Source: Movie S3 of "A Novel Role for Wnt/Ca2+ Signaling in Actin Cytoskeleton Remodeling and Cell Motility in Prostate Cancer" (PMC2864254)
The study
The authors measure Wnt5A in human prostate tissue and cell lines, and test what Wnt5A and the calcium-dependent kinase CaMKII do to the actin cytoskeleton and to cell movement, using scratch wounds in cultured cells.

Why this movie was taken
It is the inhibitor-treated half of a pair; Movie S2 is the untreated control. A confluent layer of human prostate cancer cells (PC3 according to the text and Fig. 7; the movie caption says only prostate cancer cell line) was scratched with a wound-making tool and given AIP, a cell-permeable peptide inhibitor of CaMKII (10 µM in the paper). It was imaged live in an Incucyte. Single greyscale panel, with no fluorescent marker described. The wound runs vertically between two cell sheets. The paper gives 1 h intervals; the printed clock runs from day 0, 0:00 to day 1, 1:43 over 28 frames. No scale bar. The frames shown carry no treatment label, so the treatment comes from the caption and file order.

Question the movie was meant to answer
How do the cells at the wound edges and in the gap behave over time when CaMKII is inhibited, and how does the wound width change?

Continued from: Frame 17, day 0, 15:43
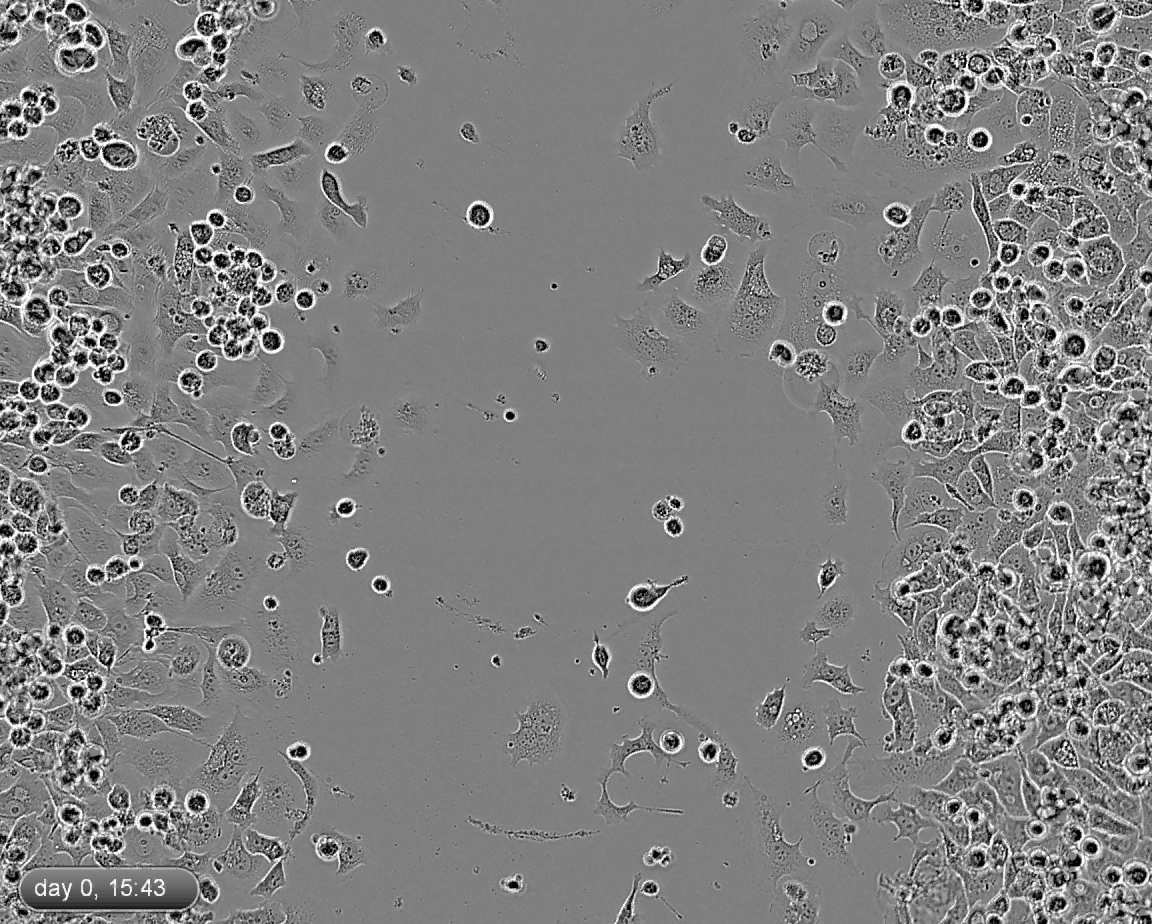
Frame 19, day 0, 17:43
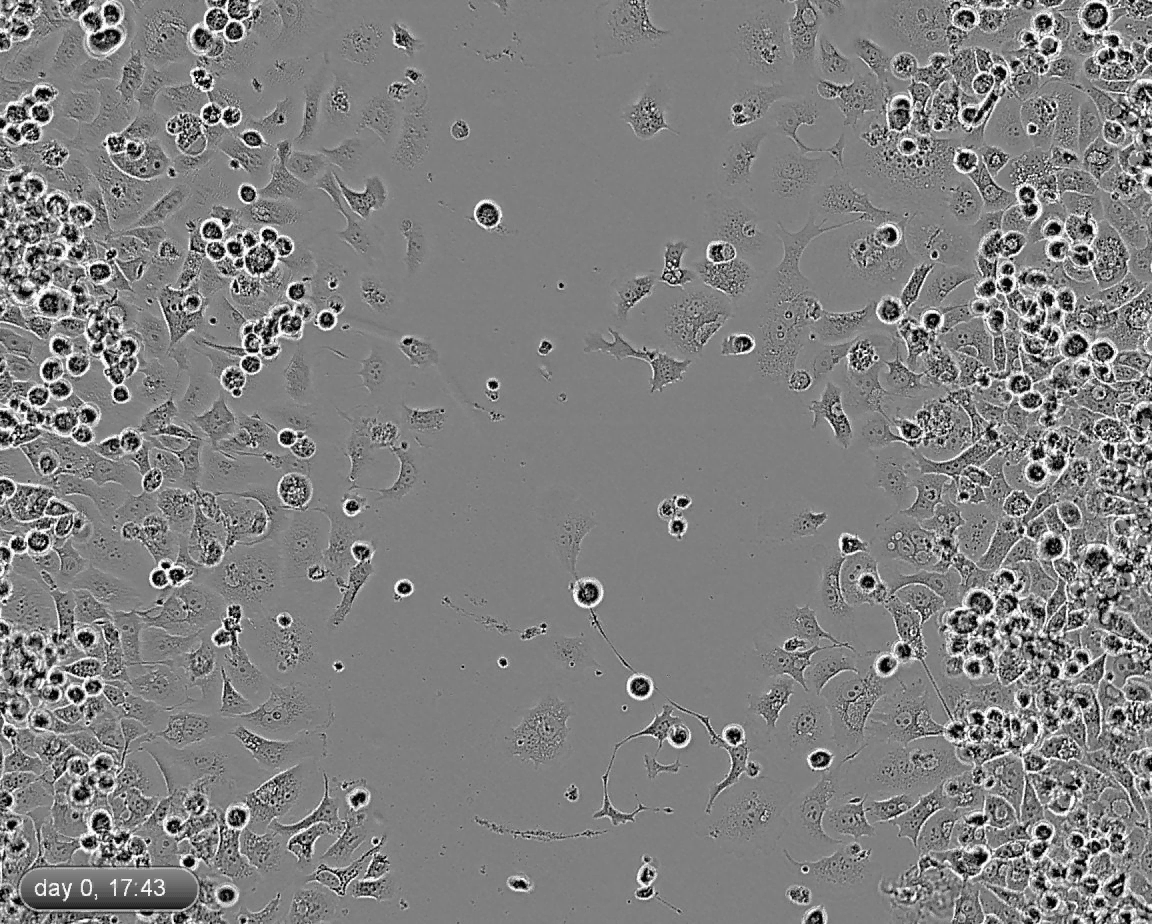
The cells now turn spreading into a real step of advance, mainly by filling the space ahead of the packed sheets. Beside both margins, scattered survivors and edge cells broaden until they form a looser but more continuous fringe. One edge cell stays tethered to its sheet by a long, taut tail, so its front is probably extending faster than its rear lets go. Near the other margin, single cells flatten and crawl ahead of the rounded cluster.

Within the gap, a small refractile spindle flattens within an hour, again showing recovery. A rounded cell shifts sideways while a thin fan appears ahead and a thread still ties it to a second sphere. It is either respreading or riding on a flat crawling cell. The crescent survivor draws out into two bodies joined by a filament, so cell separation and stretching of one cell both remain possible.

The bare channel loses about a fifth of its width in these two hours, leaving a little under half of the starting gap. Protrusion and net advance thus persist under the reported AIP treatment, several hours after the untreated cells of Movie S2 had closed their wound.

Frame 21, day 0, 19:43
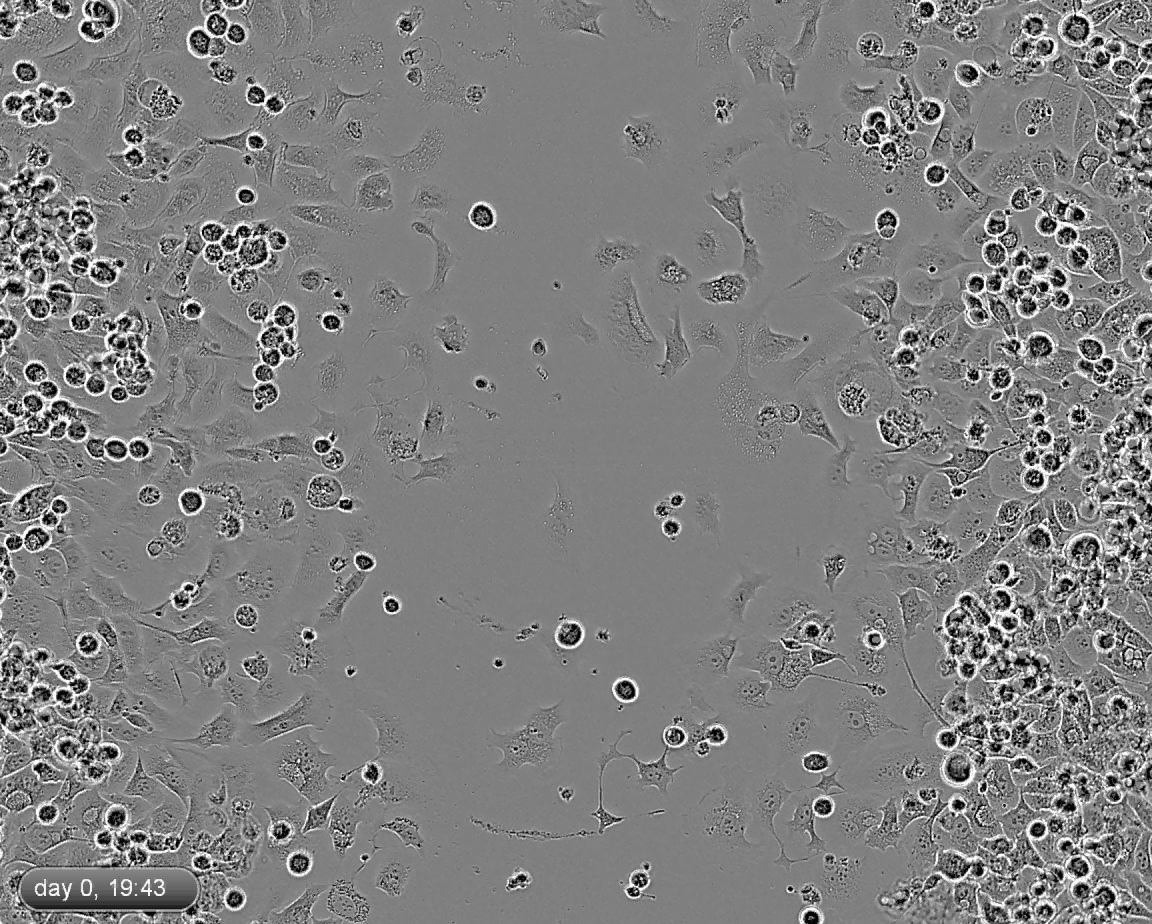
Single cells now hold a direction for longer, so the gap is filled by lone migrants and by the loose fringe behind them rather than by the packed sheets. A flat cell ahead of one margin crawls inward across both hours, stays spread and reaches the small group of round cells. Farther along that side, a large granular cell elongates and shifts inward. Front protrusion and rear release are therefore probably coordinated in these cells, despite the reported CaMKII inhibition.

The sphere-and-fan pair resolves the earlier doubt: the fan trails a long tail past the sphere, then retracts it and becomes a separate flat cell, while the sphere stays round. It was probably a rounded cell resting on a crawling one, not a respreading cell.

The tethered edge cell broadens toward the gap while its tail lengthens, so adhesion at its rear still holds. At the opposite margin, several flat cells crawl ahead trailing fine processes. The bare channel shrinks by about a quarter, to roughly a third of its starting width, but stays open.

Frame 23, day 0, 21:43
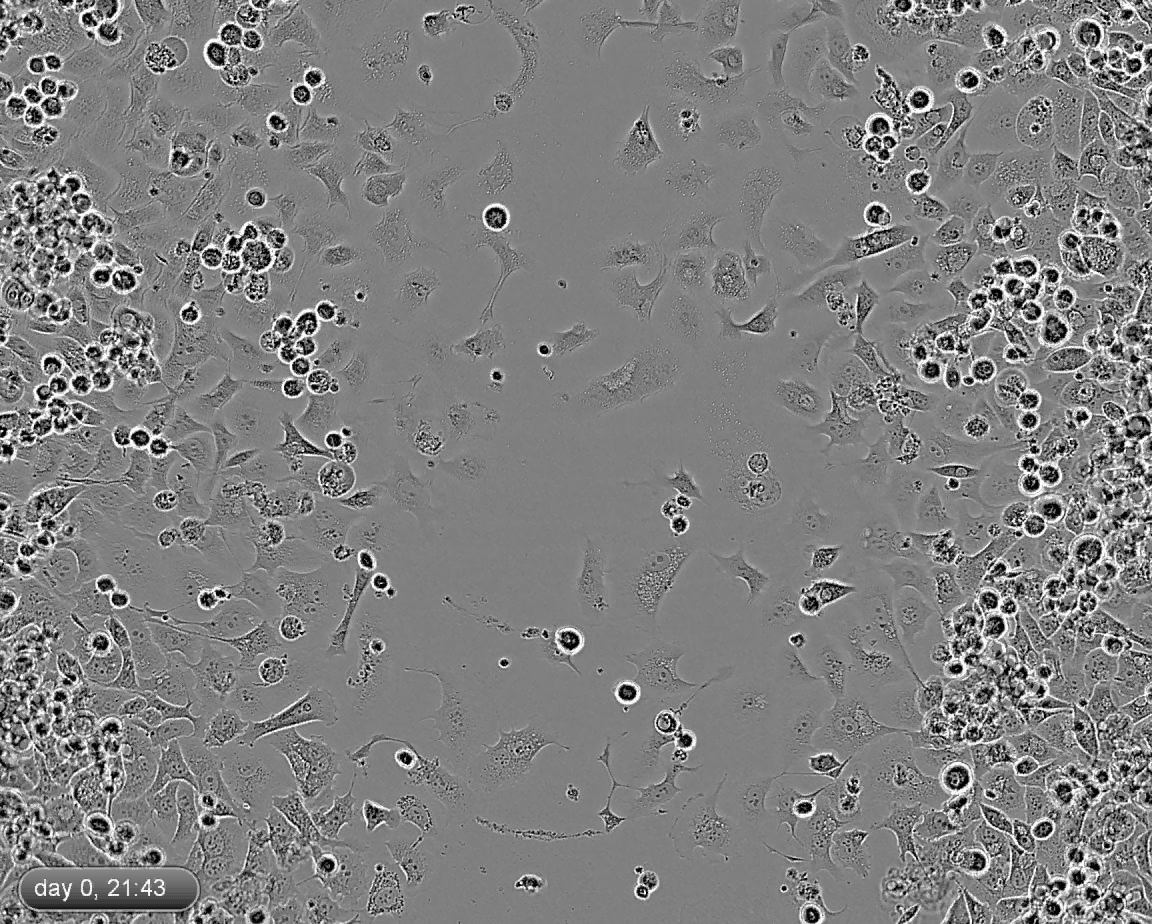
Lone migrants now carry the filling, as cells from both sides polarise and keep crawling inward. A large granular cell ahead of one sheet probably drags a long tail, frees it within about an hour and ends as a broad, tailless body deep in the gap. From the opposite side, an elongated cell reaches a round one, and a flat cell advances behind a thin process. Front protrusion and rear release are thus working together.

Direction still varies: the elongated granular survivor turns from parallel to the wound to oblique as it shifts along it. A very thin, spread cell pulls into a small disc beside a sphere, leaving granular specks where it lay; this could be migration with membrane shedding, or early death.

The tethered edge cell stays anchored. The bare channel narrows to about a fifth of its starting width and holds more single cells, while the packed sheets barely move. Movement thus continues under reported AIP, and filling is not slowing, although the untreated gap of Movie S2 was covered some eight hours earlier by the clock.

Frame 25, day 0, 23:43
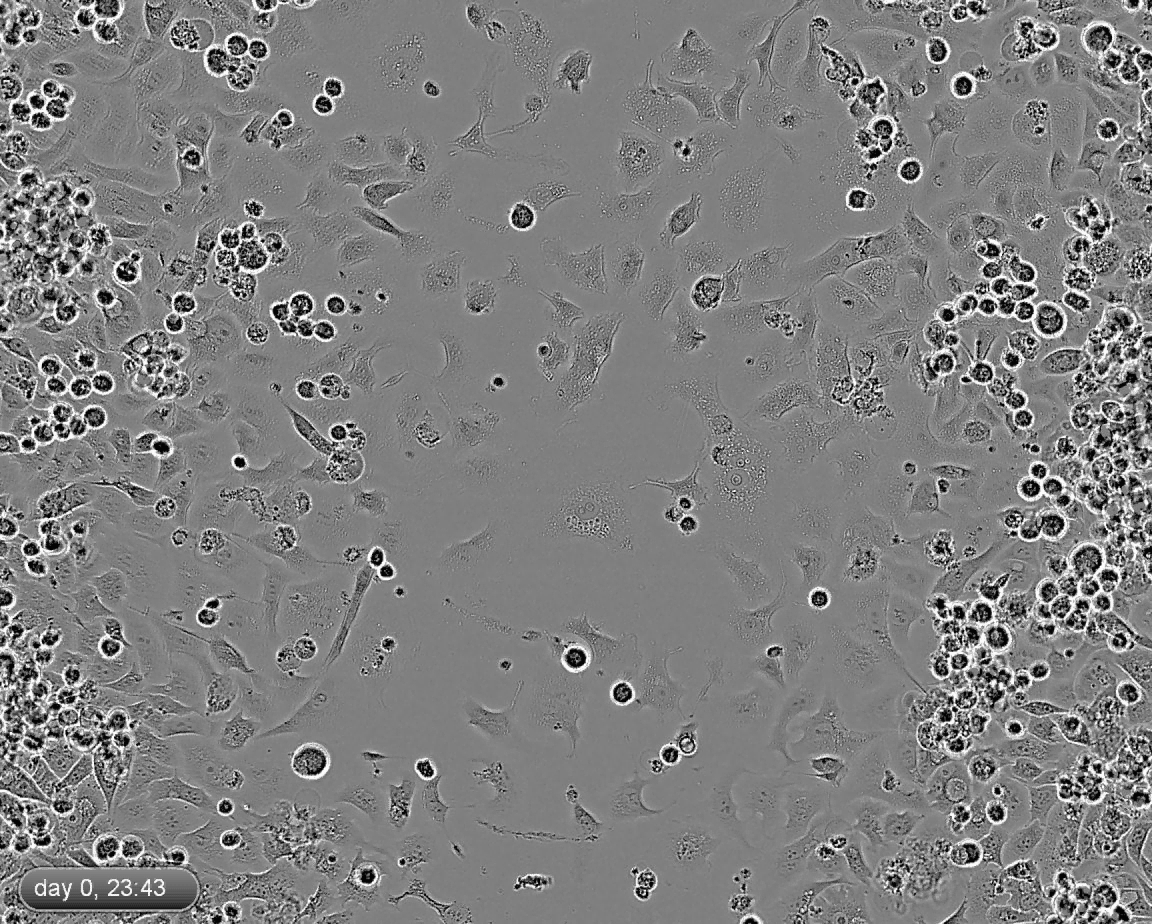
Cells now keep feeding the gap by flattening and crawling singly, and their spread bodies nearly bridge it in places, although the packed sheets hardly advance. The large granular cell deep in the gap crawls farther inward and broadens into a thin sheet, while another, oblique granular cell shifts sideways and swings to lie almost parallel to the wound. Front adhesion and rear release therefore still work, but steering varies.

The small disc with scattered specks re-expands within an hour into a very broad, granular cell, making the early death I suggested less likely. Reversible contraction fits better.

Contraction also continues. Near one margin, a flat cell becomes a large sphere within an hour and stays round without visible daughters, so mitosis and lost adhesion both remain possible. A survivor at the end of an old remnant streak stretches its arms, then pulls back to the streak. The tethered edge cell remains anchored.

Cells now cover roughly 70-75% of the original gap, yet bare patches remain about ten hours after the untreated field of Movie S2 closed.

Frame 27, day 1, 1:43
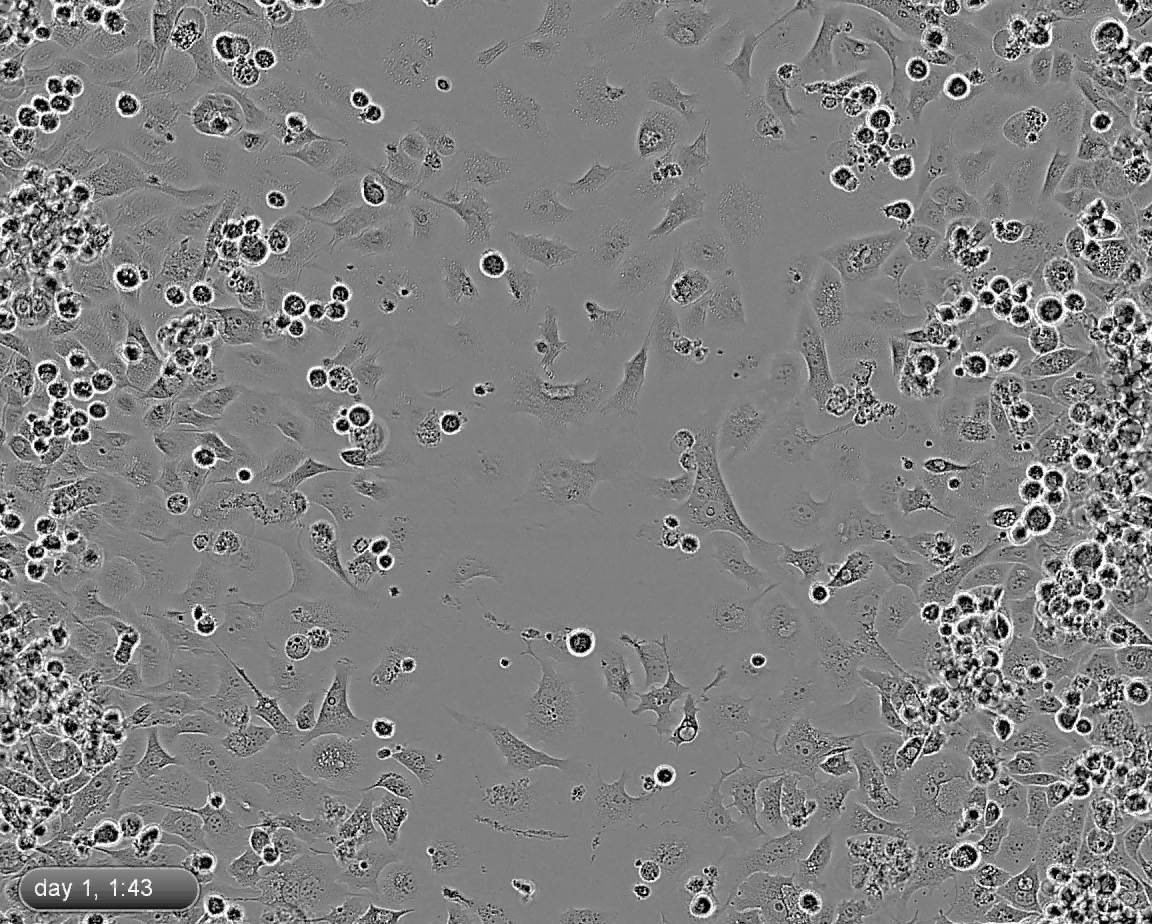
The cells end the movie still motile, but about 26 hours has not closed the wound. Single cells have partly filled the gap, while the packed sheets behind have thinned at their edges rather than moved as a front. Near one margin, a granular cell narrows into a wedge within an hour, then shifts gapward to touch a round cell. Another draws out farther into the gap, keeping a long, thin process behind it, so its front is probably advancing faster than its rear releases.

Contraction still competes with spreading. The very broad granular cell thins, then pulls in within an hour to a large triangle with a deeply concave side, as expected from tension between remaining adhesions. Conversely, the large sphere near the other margin flattens into one granular body without visible daughters, favouring reversible rounding, though failed division is possible.

Protrusion and contraction therefore persist under reported AIP, but with little collective direction, and the covered share of the gap does not measurably rise over these two hours. In Movie S2 untreated cells covered a similar gap by about 13:43, so closure was much slower in the treated field. That this reflects CaMKII inhibition is the likely reading, but kinase activity is not visible and each condition is one field.

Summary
Cells at a scratch normally extend actin-driven lamellae, adhere, and pull their rears forward. Here, under reported AIP, those steps all continued but were often poorly coordinated. At 0:00 two packed sheets flanked a gap of about two-thirds of the field, with a few flat survivors inside. From 1:43 to 7:43 contraction dominated: cells became compact, concave or round, and the fronts hardly moved. Around 10:43 to 13:43 a few cells apparently died, one swelling into a pale balloon, while others respread and polarised. From about 15:43 a loose fringe of flat cells, with lone migrants ahead, moved in from both sides and the bare channel narrowed faster.

By day 1, 1:43 spread cells occupied some 70-75% of the former gap, and the packed zones had loosened rather than moved as a front. Closure was therefore dispersed, as might be expected because PC3 cells lack α-catenin and pass each other on flat substrate without keeping contact [PMC3554680], but was incomplete after about 26 hours.

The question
Together with the untreated Movie S2, this movie answers it well. Treated edge cells first contract and reshape (0:00 to 7:43), then spread and leave as a loose fringe and single migrants (13:43 onward). The bare gap falls to just over half its starting width at 15:43 and about a third at 19:43, and by day 1, 1:43 cells nearly bridge it, leaving bare patches. Untreated cells show no such early contraction. They advance as spread, elongated cells, halve a similar gap by about 5 h, against roughly 17 h here, and cover it by about 13:43. Migration is thus not abolished under reported AIP but is some three times slower. Survivors within both gaps contribute, so width overstates sheet advance. These are single fields, the treated one carries more rounded cells from the start, and neither kinase activity nor the peptide's specificity is visible, so CaMKII inhibition is the likely but unproven cause.

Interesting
1. Contraction gives way to spreading. Cells are compact at 5:43 but broadly flat by 19:43. Untreated cells skip the contracted phase, so recovery from scratching alone explains it poorly; fading peptide activity or adaptation could. The shift is fairly clear, its cause unknown. Replenishing AIP, using a control peptide and measuring phospho-CaMKII over time would separate these.

2. Rounding is often reversible. Some spheres flatten again, one large sphere into a single granular body without visible daughters by day 1, 1:43, and one round pair was replaced by a single broad cell by 11:43. Lost adhesion or failed division could explain it; CaMKII also acts in mitosis in other systems. I am confident of the respreading, but not of failed division. Live chromatin and tubulin markers would test it.

3. Refractile round cells persist in clusters over the sheets through the final frame. They could be dying, weakly attached or crowded out, and might reseed the fringe. Similar clusters, though fewer, and some balloon-like or blebbed cells also occur in the untreated field, so they are not specific to treatment. Viability dyes with single-cell tracking, in treated and control wells, would show which die and which respread.

